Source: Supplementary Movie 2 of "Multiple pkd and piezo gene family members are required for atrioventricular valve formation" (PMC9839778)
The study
The authors use mutant zebrafish and live imaging to test whether candidate mechanosensor genes play a part in forming the atrioventricular (AV) valve, between atrium and ventricle.

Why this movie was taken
It is part of the basic description of AV blood flow in wild-type animals at several ages. It shows a live, beating wild-type heart at 78 hours post-fertilization, in brightfield, with no fluorescent marker. Single panel. In the paper's figures, hearts are in ventral view, anterior up, ventricle on the left and atrium on the right; the movie's own legend does not restate this. The bar above the image is the authors' scoring of flow across the AV canal over three cardiac cycles: green, anterograde (atrium to ventricle); red, retrograde (ventricle to atrium); blue, null (no movement between chambers). A black marker on the bar follows the printed clock. Frames are 4.13 ms apart, from 0 to 1441.37 ms. Scale bar 50 µm.

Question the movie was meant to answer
At this age, in which direction, if any, does blood move between the two chambers at each moment of the heartbeat?

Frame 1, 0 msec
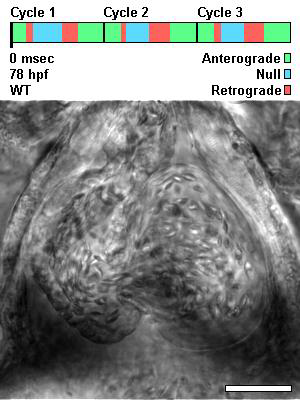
The two-chambered embryonic heart moves blood by contracting its atrium and then its ventricle, with the atrioventricular (AV) canal as the gate between them. Following the paper's orientation, the thin-walled, rounded atrium lies on the right and the more compact ventricle on the left. They meet at a narrow posterior waist, just anterior to the cleft in the outer heart contour. Unlabelled red blood cells, visible by their own refraction, act as flow tracers.

From other work, the superior AV leaflet can already be a thin, free-moving flap by 72 hpf, while the inferior one lags (PMC8794269); leaflets that stop backflow are described only by about 5 days (PMC4894956). At 78 hpf the canal therefore probably closes imperfectly and some blood can slip back. In zebrafish, this reversing flow is known to act through endocardial klf2a to drive valve formation (PMC2773122). This wild-type recording therefore describes the mechanical input that candidate mechanosensors might read. Three cycles in about 1.44 s give roughly 125 beats per minute.

At clock zero, the atrium is broad and densely packed with red cells, and the ventricle also holds blood. Cells near the canal appear elongated and aligned along its axis, as expected for fast passage through a constriction, perhaps with some motion blur. A single frame cannot give direction, but the authors score anterograde flow; the full atrium is probably beginning to contract and filling the ventricle.

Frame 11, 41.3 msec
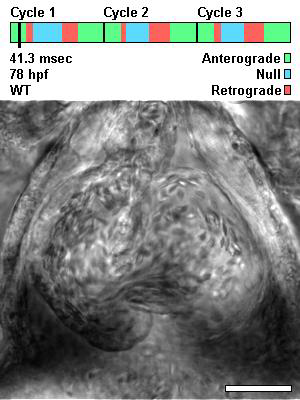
The atrium is now contracting and pushing blood through the AV canal into a still-relaxed ventricle. The posterior atrial wall pulls inward from the start, while red cells at the atrium's anterior end stay put until about 20 ms and only then are swept posteriorly. The ventricle swells over the same 41 ms: its posterior wall bulges about 6 µm outward and toward the atrium, and red cells in its anterior part are pushed on toward the outflow end. One chamber shrinking as the other expands fits the authors' anterograde score and supports the earlier guess of atrial systole.

Red cells in the canal blur into long streaks along its axis, so the endocardium lining it is probably under strong forward shear. Shortening that starts at the posterior side fits a wave spreading from the venous pole, though tissue moving out of focus could exaggerate it. From other work, the AV canal conducts slowly, and a delay between atrium and ventricle is present from 36 hpf (PMC8558220), giving the ventricle this time to fill. The atrium still holds many cells, so emptying is incomplete.

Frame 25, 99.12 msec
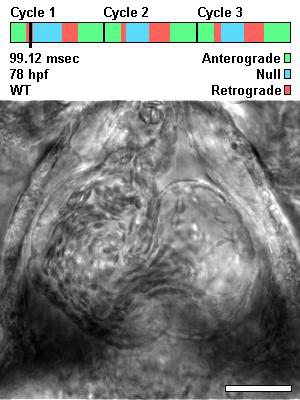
The atrium completes most of its contraction and flow at the AV canal reverses, marking the approach of the handover from atrial to ventricular systole. The anterior and outer atrial walls draw inward after the earlier posterior shortening, supporting a contraction that spreads from the venous pole. Red cells thin out across the atrium until few remain in focus, while the ventricle stays full and its cells are arranged in a swirl, probably as the incoming jet recirculates.

The authors score retrograde flow from about 78 ms, and red cells at the ventricular entrance do turn back toward the atrium at about 74 ms, once the atrium has nearly emptied. Over the same tens of milliseconds the ventricle's posterior wall is drawn several micrometres anteriorly, and the posterior canal wall lifts into an arch. The shrinking atrium may be pulling the whole AV junction, or the ventricle may be starting to tighten; either would squeeze a little blood back before the canal seals. Because the canal tissue itself moves toward the atrium, not all of the apparent backflow need be blood. Its endocardium would nonetheless experience shear in both directions within tens of milliseconds.

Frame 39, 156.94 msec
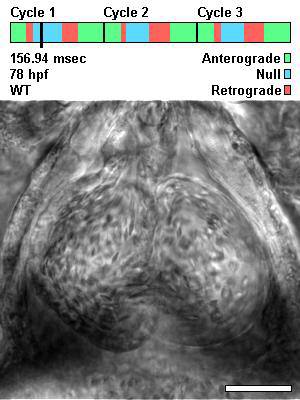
The AV canal stops passing blood, the ventricle begins to eject, and the atrium relaxes and refills from the veins. First comes a last puff of backflow: around 107 ms, red cells on the atrial side of the canal curl into a compact, mushroom-like cluster, as expected of a small jet entering a nearly empty chamber, then scatter by about 120 ms. The authors score null flow from about 112 ms, and from roughly 135 ms the streaks in the canal hold still from moment to moment. They are therefore probably opposed canal or leaflet surfaces rather than passing cells.

As the canal stills, red cells in the anterior ventricle set off toward the outflow tract, from about 120 ms, and reach roughly 0.4 mm/s by 150 ms. Ejection thus begins as the AV canal shuts. The ventricle's posterior wall first slips back to its earlier position, so its lift during backflow was probably traction from the contracting atrium.

The atrium goes from sparse to crowded with red cells, and its outer and posterior walls move outward, its anterior part relaxing last. With no AV flow, most of this blood must come through the venous inlet, outside the visible plane, though some cells could simply be moving into focus. The canal endocardium should now feel little flow shear, though squeezing may still load it.

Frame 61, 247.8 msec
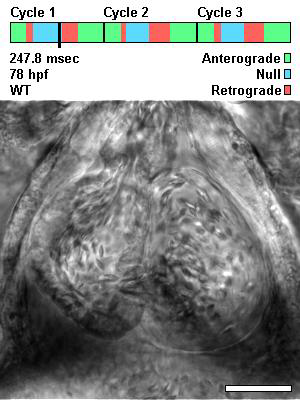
The ventricle is now in full systole, ejecting blood forward while the AV canal holds against its pressure. Red cells in the anterior ventricle stream toward the outflow tract at roughly 0.45 mm/s, slowing toward the end of this interval. The blood-filled lumen draws away from the outer wall, leaving a wider, cell-poor rim that probably includes thickening myocardium, and the posterior wall pulls anteriorly, deepening the cleft between the chambers.

The canal narrows to a point at its ventricular end, where two dark edges converge. These edges hold still while blood races past them inside the ventricle, so they are probably the two sides of the canal, cushion or leaflet, pressed together. Their stillness supports the null score directly: nothing visible crosses the canal. A thin gap below the resolution of the image could still exist.

The atrium bulges further posteriorly, but its anterior red cells barely move after about 200 ms, so filling there has slowed. The canal endocardium is probably squeezed more than sheared.

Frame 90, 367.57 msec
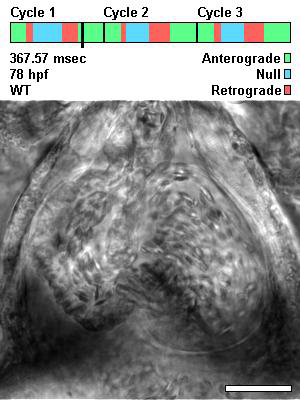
The ventricle stops ejecting while it is still shortening, so its last squeeze sends blood back through the AV canal; then it relaxes and flow turns forward. Red cells in the anterior ventricle lose their motion toward the outflow tract by about 270 ms, although their slanting files persist longer. They then drift back toward the canal at roughly 0.2 mm/s, and cells on the atrial side of the canal are pushed into the atrium. The posterior ventricular wall meanwhile keeps moving anteriorly until about 325 ms.

The authors score retrograde flow from roughly 264 to 347 ms. Most of it therefore falls within late ventricular shortening, and only its end in relaxation. The canal probably loosens, or the outflow tract stops accepting blood, while ventricular pressure is still above atrial.

Forward flow resumes at about 347 ms, and by 367 ms atrial cells stream toward the canal and the wall between the chambers tilts. The atrium's posterior outline has barely moved, so filling probably begins passively, by ventricular recoil. The wedge of tissue on the posterior canal wall whose tip marked the pinch stays in view and rounds off as forward flow starts, so it is part of the canal wall and not passing blood. The canal endocardium has now met a second, longer shear reversal.

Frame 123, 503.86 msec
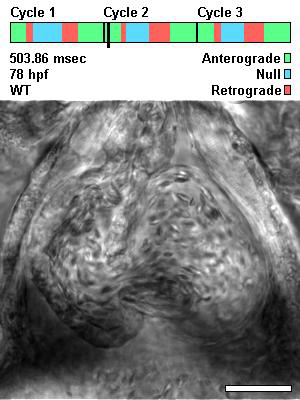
The ventricle fills in two steps, first passively and then by atrial contraction, which begins the second heartbeat. Up to about 438 ms, the relaxed ventricle widens posteriorly while the posterior outline of the atrium holds still, supporting the earlier idea of filling by ventricular recoil and atrial pressure. Red cells streak through the canal and then curve along the posterior ventricle, as expected of an incoming stream turning at the wall.

From about 438 to 465 ms, both outlines nearly stop changing and cells entering the ventricle slow by roughly a third or more, but they keep moving forward, as the authors score. The posterior atrial wall begins to pull in at about 465 ms, the outer wall at about 480 ms and the anterior end only near 500 ms. This order strengthens the case for a wave spreading from the venous pole. By 504 ms, canal cells blur again and the ventricle bulges further, repeating the atrial systole of cycle 1.

The rounded fold on the posterior canal wall, the same tissue as the earlier wedge, persists through the forward flow; it is possibly cushion or leaflet. The canal endocardium therefore probably receives two forward shear pulses per beat rather than one steady push.

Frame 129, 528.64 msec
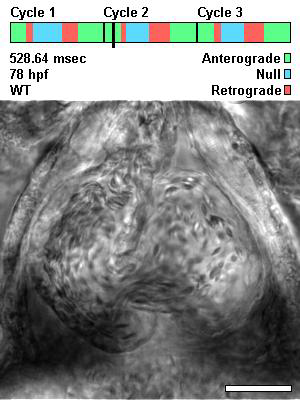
Atrial systole is now in full drive, pushing a fast stream through the AV canal and stretching the ventricle toward its end-diastolic volume. Over 25 ms, the ventricle's posterior wall bulges farther out and toward the atrium. In the atrium, red cells thin out and draw away from the posterior and outer wall, leaving a cell-poor rim that probably combines thickening muscle and cleared plasma. Cells at the atrium's anterior end, still until about 500 ms, now join in and move posteriorly at roughly 0.4 mm/s, so the contraction has spread across the chamber some 35 ms after it began at the posterior wall.

Red cells streak through the canal without a pause and, by about 524 ms, bend around the fold on its posterior wall into the posterior ventricle. In the anterior ventricle, cells stack into curved rows near the midline, probably as displaced blood recirculates. The fold is not a fixed post: its tip is drawn roughly 8 µm toward the atrium during these 25 ms, probably because the contracting atrium pulls on the canal wall. Its endocardium thus probably takes strong forward shear together with stretch, consistent with the anterograde score.

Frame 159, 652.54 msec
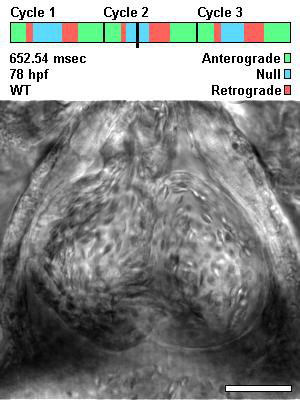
The heart hands over from atrial to ventricular systole again, with a brief AV backflow, and the atrium refills while the ventricle ejects. The atrium's posterior part finishes shortening by about 590 ms and its anterior part by about 606 ms, repeating the cycle 1 sequence. As it does so, the fold on the posterior canal wall slides toward the atrium and lifts into an arch, so fold and arch are one piece of canal wall.

The authors score retrograde flow from roughly 568 to 596 ms, slightly shorter than in cycle 1. Cells at the ventricular entrance move back for about 43 ms in both beats, so the difference may lie in the scoring; the lifting canal wall probably carries part of this motion. Near its end, a few red cells form curved streaks fanning from the canal into the nearly empty atrium, as expected of a regurgitant jet.

The curled rows in the anterior ventricle break up after about 596 ms and cells there set off toward the outflow tract, so ejection again begins as AV flow stops. The canal's streaks freeze from about 620 ms, supporting the null score. Meanwhile the atrium fills with red cells and bulges posteriorly, presumably from the veins. The canal endocardium has probably passed from brief reversed shear to compression.

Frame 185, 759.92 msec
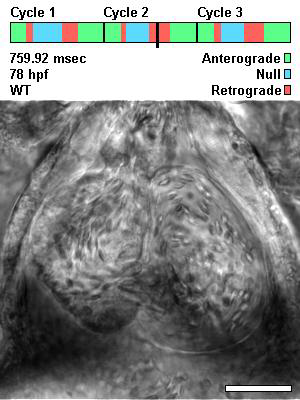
The ventricle drives through most of its ejection, and the AV canal starts to leak just before that ejection ends. The ventricle's posterior wall pulls anteriorly throughout, its blood-filled lumen retreats from the outer wall, and red cells in its anterior part stream toward the outflow tract until about 750 ms. The atrium meanwhile bulges posteriorly while its anterior cells barely shift after about 680 ms, so it is probably being filled from the veins and stretched by the neighbouring ventricle's shortening.

The authors score retrograde flow from roughly 712 ms, about 30 ms earlier in the beat than in cycle 1. The underlying motion does not move earlier: cells at the ventricular entrance begin to turn back about 229 ms into both beats, and outflow-ward motion stops about 270 ms into both. The earlier score probably reflects where a slow start was judged to begin.

Two dark edges converge on a narrow point at the canal's ventricular end, as in cycle 1. They are already still before any backflow, so they are probably canal walls or leaflets. Blood begins to flicker between them only at about 735 to 745 ms. This looks like a narrowed orifice that is forced open late in systole, giving the endocardium reversed shear on top of compression.

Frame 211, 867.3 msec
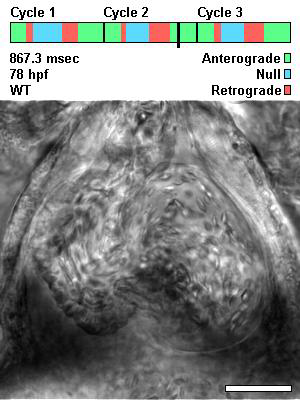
The ventricle finishes its squeeze and then relaxes, and AV flow turns from backward to forward. Outflow-ward motion has stopped, yet the posterior ventricular wall keeps moving anteriorly until about 805 ms. Red cells in the mid-ventricle drift toward the canal at roughly 0.2 mm/s and the cells just inside the atrium are pushed away from it. As in cycle 1, the long leak is therefore driven mainly by the last part of ventricular shortening. By 797 to 814 ms, red cells in the anterior ventricle also lose their slanting alignment.

The authors score retrograde flow until about 824 ms, making this leak roughly 110 ms long against 85 ms in cycle 1, mostly through its earlier scored start. The canal's edges still converge on a narrow point at 830 ms, after forward flow is scored, so falling ventricular pressure probably reverses the flow before the orifice widens. By 867 ms, the wall between the chambers tilts, atrial cells crowd the canal's mouth, and cells fill the previously cell-poor posterior ventricle. The atrium's posterior outline holds still, again fitting passive filling.

The wedge on the posterior canal wall stays in view throughout; its tip shifts about 4 µm posteriorly as the canal opens and rounds into the fold seen in cycle 1. It is thus present in backward and forward flow, as a cushion or leaflet would be.

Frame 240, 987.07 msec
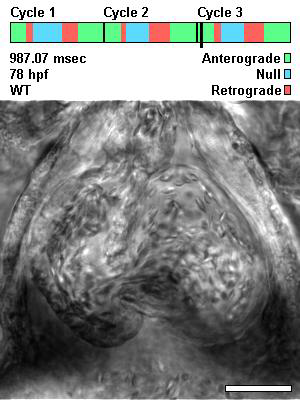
The ventricle again fills in two steps, passively and then by atrial contraction, which opens the third heartbeat. Until about 925 ms it bulges posteriorly while the atrium's posterior outline holds. Red cells stream over the canal fold and curve into the posterior ventricle, leaving a cell-poor patch beside the stream, possibly the core of a recirculating eddy.

From about 925 to 950 ms both chambers nearly stop changing and cells entering the ventricle slow to roughly two-thirds of their earlier speed, so pressures have probably evened out without forward flow ceasing. The posterior atrial wall starts to pull in at about 950 ms and the outer wall at about 970 ms, while cells at the anterior end are only starting to move at 987 ms, again a wave from the venous pole. By then the ventricle swells and canal cells form long streaks. All of this is scored anterograde, so the fold's endocardium probably again receives two forward shear pulses.

Several marks in the anterior atrium keep their shape and spacing during passive filling. Their pattern differs from that of cycle 1, so they are red cells resting in a quiet pocket, exchanged from beat to beat, rather than cells fixed to the wall.

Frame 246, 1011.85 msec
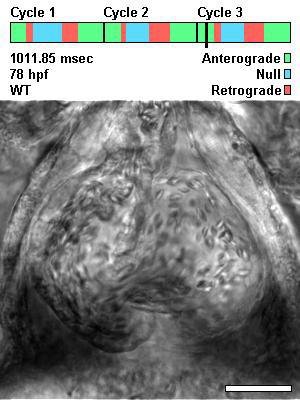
The atrium is in full systole for the third time, driving blood through the AV canal and stretching the ventricle toward its end-diastolic volume. The ventricle's posterior wall bulges farther out and toward the atrium, while red cells thin out across the atrium until many can be seen singly. Cells at its anterior end now also move posteriorly, at roughly 0.4 mm/s, so the contraction has reached the whole chamber and emptying is well advanced.

Red cells cross the canal as fine parallel streaks and, by about 1003 ms, bend around the posterior fold into the posterior ventricle. The fold's tip is drawn roughly 8 µm toward the atrium, as in cycle 2, probably by the contracting atrial wall, so its endocardium probably combines strong forward shear with stretch.

In the ventricle, the cell-poor patch beside the stream gains cells from about 1003 ms, and anterior cells gather into curls near the midline, as in cycle 2. The inflow is probably mixing into that patch, so if it was an eddy core, it was short-lived; cells shifting into focus could contribute.

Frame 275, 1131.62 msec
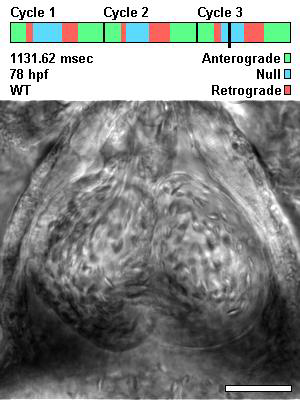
The heart makes its third handover from atrial to ventricular systole, again with a short AV backflow. The atrium clears from its posterior and outer side first; by 1074 ms its anterior wall draws inward and few cells remain. The fold on the posterior canal wall slides toward the atrium and lifts into an arch, as in cycle 2. The authors score retrograde flow from roughly 1052 to 1088 ms; cells at the ventricular entrance move back from about 1038 to 1080 ms, the same duration as in the earlier beats, with the lifting canal wall probably contributing. A small group of sharp cells sits just inside the atrium by the canal at 1090 ms, possibly left by the regurgitant jet.

Red cells in the anterior ventricle set off toward the outflow tract at about 1080 to 1090 ms and reach about 0.4 mm/s by 1108 ms, so ejection begins as AV flow stops. A ring of cells mid-ventricle lasts until about 1111 ms, so the inflow swirl outlasts AV flow and is then drawn into the ejection stream; by 1131 ms the ring is lost.

The atrium refills and bulges posteriorly during scored null flow, presumably from the veins. The canal's streaks hold still from about 1105 ms, as in the earlier beats, so its walls are probably pressed together and its endocardium experiences little flow.

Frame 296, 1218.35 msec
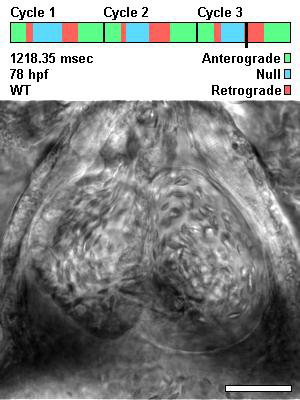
The ventricle ejects through most of its third systole, and the AV canal narrows before it begins to leak. The ventricle's posterior wall pulls steadily anteriorly while red cells in its anterior part run in slanting files toward the outflow tract at roughly 0.45 mm/s, slowing by the end of the interval. A cell-poor rim widens along the outer wall, as expected of thickening myocardium around a shrinking lumen.

During scored null flow, cells in the atrium curl around near the canal mouth by 1160 to 1173 ms, probably swirled by venous inflow. The atrium then bulges posteriorly, while its anterior cells barely move after about 1173 ms.

The canal shows roughly parallel, motionless streaks until about 1160 ms. By 1189 to 1206 ms they have closed in on a narrow point at the ventricular end, still without flicker between them, so they are probably the canal's walls or leaflets drawing together. The authors score retrograde flow from about 1208 ms, but at 1218 ms little visibly crosses, so the leak is only starting. The pinch thus precedes the leak and persists into it. This supports a squeezed but imperfectly sealed orifice, whose endocardium probably passes from compression to compression plus reversed shear.

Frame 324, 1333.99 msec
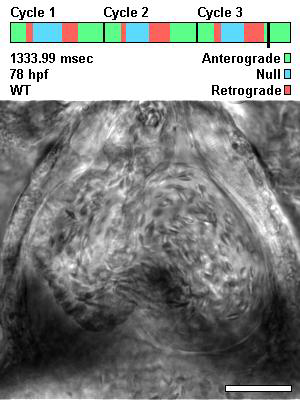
The ventricle spends its last shortening pushing blood back into the atrium, then relaxes, and AV flow turns forward before the canal visibly opens. Red cells in the anterior ventricle stop moving toward the outflow tract at about 1235 ms, about the same point in the beat as before, although their slanting files persist until about 1255 ms. By 1276 ms they curl and scatter as they drift back toward the canal. Blood flickers through the pinched canal from about 1225 ms.

The authors score retrograde flow until roughly 1311 ms, a leak of about 100 ms. The posterior ventricular wall keeps moving anteriorly until about 1290 ms, so most of the leak again falls within ventricular shortening and only its last part in early relaxation.

The canal's edges still converge on a narrow point at 1297 and 1313 ms, so the orifice stays pinched as forward flow begins, as in cycle 2. Within the next 20 ms the wall between the chambers tilts and atrial cells, nearly still until then, shift toward the canal. A rising atrial-to-ventricular pressure difference probably pushes that wall toward the relaxing ventricle. The atrium's posterior outline holds, again fitting passive filling, and the canal endocardium probably returns to forward shear.

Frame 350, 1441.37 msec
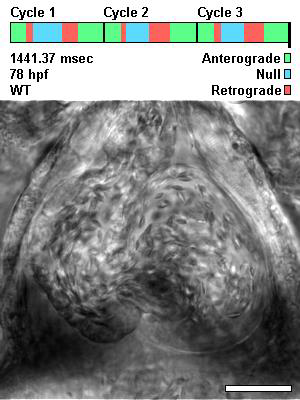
The ventricle completes passive filling and the third cycle ends, apparently just before atrial systole becomes visible. Its posterior wall bulges outward and toward the atrium mostly before about 1404 ms, then nearly stops. The atrium's posterior outline holds throughout, so ventricular relaxation and higher atrial pressure probably drive this filling.

Early on, red cells streak through the canal, and by about 1371 to 1388 ms they bend around the rounded posterior fold and curve along the ventricle's outer side. Cells still cross the canal at 1441 ms and flow is scored anterograde, but those entering the ventricle have slowed to roughly half their speed near 1356 ms. The fold's endocardium therefore probably sees forward shear ease before the next atrial pulse.

Across all three beats, the authors score two backflows, a brief one after atrial emptying and a longer one that spans the last part of ventricular shortening, after ejection has waned. Together they occupy roughly a quarter of each cycle, so this valve-forming endocardium probably experiences repeated shear reversal, as expected before the leaflets are competent.

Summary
The embryonic heart moves blood by contracting the atrium and then the ventricle across a canal that closes only for part of systole. It completed three beats in about 1.44 s, about 125 per minute, with red cells as flow tracers. In each beat, atrial contraction spread from the posterior, venous side to the anterior end over roughly 35 ms and drove blood into the relaxed ventricle (scored 0–78, about 480–568 and 962–1052 ms). As the atrium emptied, a brief backflow followed (about 78–112, 568–596 and 1052–1088 ms). AV flow then stopped just as the ventricle began ejecting, while the atrium refilled, presumably from the veins. A longer backflow (about 264–347, 712–824 and 1208–1311 ms) began as ejection waned and lasted mostly while the ventricle's posterior wall was still shortening. Forward flow then resumed as the ventricle widened while the atrium's posterior outline held still, suggesting passive filling before the next atrial contraction. The canal endocardium therefore probably meets forward shear, reversal, compression and a second reversal in every beat.

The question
The movie answers this clearly. Each beat runs anterograde, short retrograde, null, long retrograde, anterograde; the scored shares are about 46% forward, 27% null and 27% retrograde. The paper's wild-type movies at 54 and 102 hpf score about 41% and 5% retrograde, and 0% and 66% null, so this heart is midway toward a working valve. Forward flow is supported by the atrium emptying as the ventricle swells. Null flow is supported because the canal's streaks hold still while blood streams out of the ventricle. Long backflow is supported by cells on both sides of the canal drifting toward the atrium at roughly 0.2 mm/s. The short backflow is least certain, because the canal wall itself lifts and slides then. Exact switch times still rest on the authors' scoring.

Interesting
1. Ventricular filling has two phases, with near-still outlines and slowed inflow between them (about 438–465 and 925–950 ms). Relaxation may fill the ventricle before the atrium contracts, giving two forward shear pulses. I am fairly confident of the phases, less of the shear. Red-cell velocimetry, with atrial contraction optogenetically silenced, would test this.

2. The long backflow is powered by leftover ventricular squeeze. Motion toward the outflow tract stops about 270 ms into every beat, yet the posterior wall shortens for roughly another 50–60 ms and blood drifts back to the canal. Either the outflow closes early or the pinched canal gives way first. The scored 30 ms earlier onset in cycle 2 is not matched by the motion. I am fairly confident of the order, not of the cause. Imaging the outflow tract together with labelled endocardium and myocardium could separate them.

3. A wedge of tissue on the posterior canal wall is visible through the long backflow and passive filling, then is pulled toward the atrium and arches during atrial systole. It behaves as wall-anchored cushion or leaflet that blood must turn around. Confidence is moderate that it is canal tissue, low on which part. Endocardial reporters, Alcama staining and klf2a reporter mapping would test this.

